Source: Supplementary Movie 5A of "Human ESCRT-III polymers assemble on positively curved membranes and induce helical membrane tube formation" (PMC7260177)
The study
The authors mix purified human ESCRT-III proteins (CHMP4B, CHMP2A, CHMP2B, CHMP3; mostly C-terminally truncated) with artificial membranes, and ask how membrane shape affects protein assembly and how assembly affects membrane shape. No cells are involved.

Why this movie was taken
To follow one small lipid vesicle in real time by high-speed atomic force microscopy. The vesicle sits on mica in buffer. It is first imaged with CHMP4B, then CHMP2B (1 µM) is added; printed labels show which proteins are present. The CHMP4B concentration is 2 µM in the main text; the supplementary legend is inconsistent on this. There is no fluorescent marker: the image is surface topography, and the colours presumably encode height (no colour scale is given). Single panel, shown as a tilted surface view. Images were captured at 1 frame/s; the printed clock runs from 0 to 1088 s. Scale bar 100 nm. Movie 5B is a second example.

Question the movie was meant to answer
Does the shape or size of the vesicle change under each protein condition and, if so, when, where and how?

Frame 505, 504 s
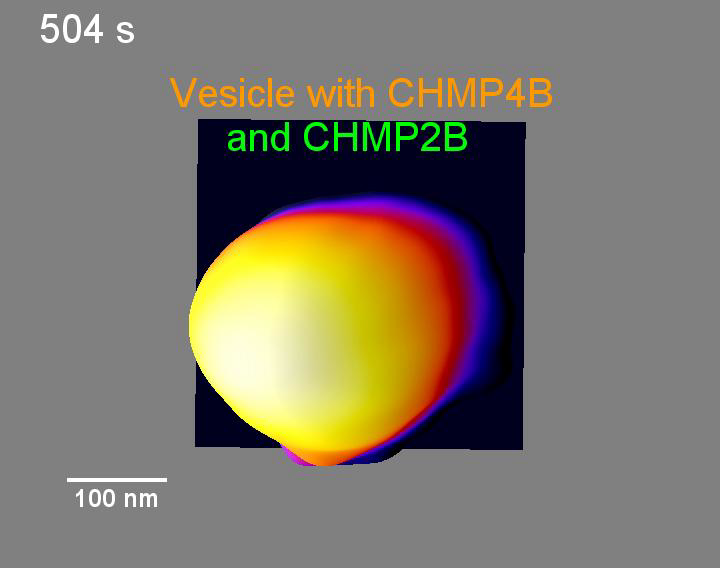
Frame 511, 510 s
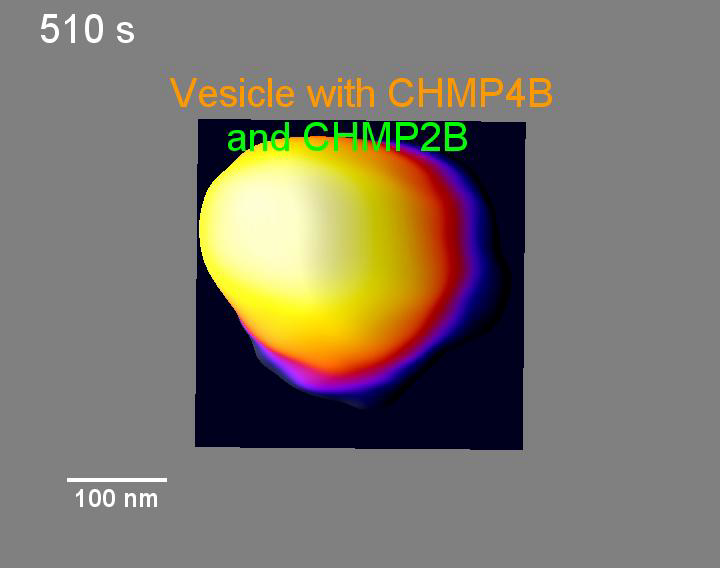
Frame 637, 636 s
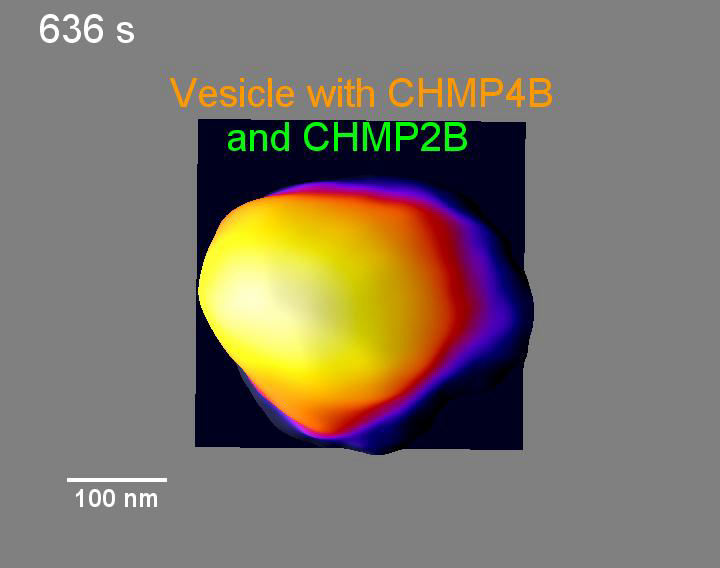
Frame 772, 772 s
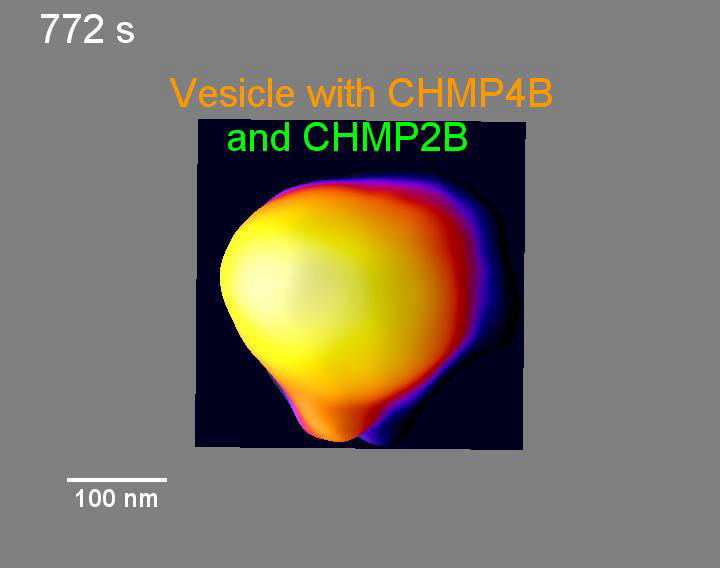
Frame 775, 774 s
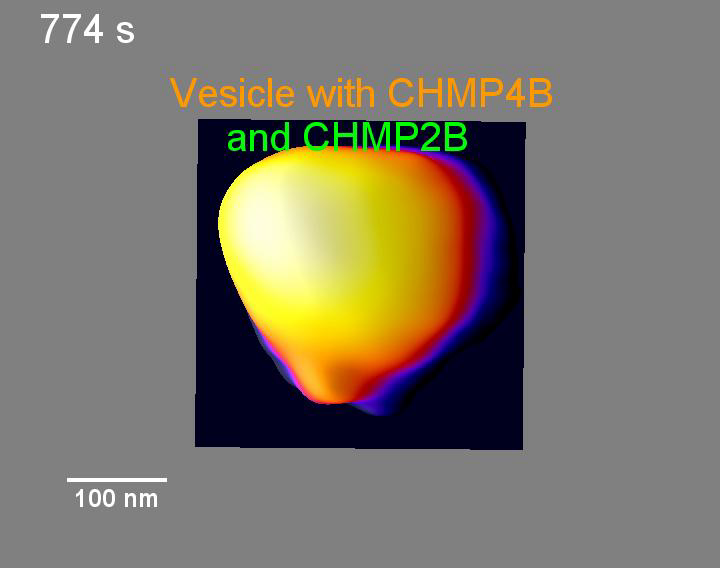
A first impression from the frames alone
A local outgrowth develops at one site only after CHMP2B is present, from low step to taper to blunt nub, over about ten minutes. Seen: this end is rounded with CHMP4B alone and until about 440 s. It carries a low step at about 476-510 s, a taper by 560-636 s, a nub with concave shoulders at 772 s and a larger nub from 932 to 1088 s. It travels with the vesicle through several whole-body shifts, so the scan edge does not create it. Known: CHMP4B is the main filament former and CHMP2 subunits are thought to change polymer curvature and stiffness. Inference: a mixed polymer on the outer leaflet may be stabilising an outward bud or the start of a tube. This is outward deformation from the protein-exposed side, opposite to the classical topology of ESCRT budding. No coat is resolved and there is no buffer-addition control in this movie.

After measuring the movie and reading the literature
Vesicle slowly grows a nub after CHMP2B
In both filmed vesicles carrying CHMP4B and CHMP2B, a blunt outward bump grows slowly at one place; the authors report and picture this themselves, and the films alone do not show which protein causes it.

The nub is real in this vesicle, but it is the result the movie was published to show, and the movie cannot prove its cause. No buffer-addition or CHMP2B-alone AFM and no protein marker are available, and the CHMP4B phase is a flawed control: 11 of its 94 decoded frames already score as a nub, six between frames 129 and 151. They are brief and lie close to the lower scan limit, so cropping probably makes most of them.

After CHMP2B, growth is clear. The near end, measured as width just above the tip over maximum width, narrows from 0.60 at frames 376-440 to 0.41 at 741-830 and 0.39 after 912. Frames with a distinct nub go from 0 of 16 to 1 of 27, 14 of 23 and 22 of 45. From 510 to 830 the tip is well inside the scan area and the nub survives whole-vesicle shifts. Uniform shrinkage does not explain it: maximum width fell 9%, width near the tip 36%. Growth is uneven, and roughly half of late frames show no distinct nub by this measure.

Movie 5B repeats it, making 2 of 2 filmed vesicles. There a shallow bump, present from the start, becomes a nub after about 240 s. 5B has no CHMP4B-only part. Both movies show a weaker prong to the right of the main nub. I could not tell a second bud from a double-tip ghost.

I prefer, at about 65%, that CHMP2B joining CHMP4B on the outer leaflet stabilises an outward bud. One bare and one CHMP4B vesicle show no nub at 692 and 860 s, and two further vesicles are deformed with both proteins. Liposomes given CHMP4B and then CHMP2B form tubes, while other orders of addition do not. Protein at the nub and a later tube are inferred. CHMP2B alone also raised tubulation in cryo-EM, though it does not tubulate giant vesicles in PMC8033747.

The paper states that CHMP2B 'induced the formation of an outward protrusion'. Fig. 3d shows this movie's nub, and the second prong too. A reviewer singled out the protrusion and asked for the repeat that became Movie 5B. A companion paper on the yeast proteins, PMC7260168, discusses the unexpected outward direction. What is left is a growth curve with caveats, so interest is low.

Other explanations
(a) Tip or scan effect (tip change, double tip, pushing), about 15%. For: streaky frames; second prong to the right in both movies, at a roughly similar offset judged by eye (55-65 nm). Against: the main nub lasts minutes, survives whole-vesicle shifts, and the rendered view is opposite in 5A and 5B. The last point is weak, because scan direction and view rotation are not given. No test of tip shape could be run.
(b) Deflation or shrinkage with a pinned corner, about 10%. Uniform shrinkage came out against it: 9% in maximum width v 36% near the tip. Local pinning was not tested.
(c) CHMP2B alone, about 5%. For: 30.2 +/- 1.6% spontaneous LUV tubulation with CHMP2B alone. Against: no GUV tubulation in PMC8033747. No HS-AFM test available here.
(d) A bulge already present under CHMP4B that CHMP2B or time only enlarges, about 5%: 11/94 CHMP4B frames, but the first clear frames after addition are blunt (0/16 at 376-440).
(e) Scan-edge cropping: rejected for 510-830; likely for many CHMP4B-phase points.

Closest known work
PMC7260177 (source; opened by passages): nearest, the same movie and claim. Left as new: only the time course and its caveats. PMC7260168 (opened by passages): yeast Snf7 then Vps24/Vps2 give helical tubes from liposomes, described as opposite to the physiological direction; EM after hours, not live AFM. PMC8033747 (opened by passages): CHMP2B alone stiffens vesicles and does not tubulate GUVs; CHMP2A+CHMP3 give rare short outward protrusions. PMC9023468 (opened by passages): HS-AFM of Snf7 on curved and soft supports, not a nub on a free vesicle in passages read.

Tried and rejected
Scan-edge origin of the mid-movie nub: rejected. Uniform shrinkage as cause of the taper: rejected. Spliced or repeated frames: only the title card repeats. Clean absence under CHMP4B: not upheld, 11/94 frames. Scripts in checks printed nothing and a check failed; rewritten. True height, length and volume were not recovered from tilted, shaded renderings.

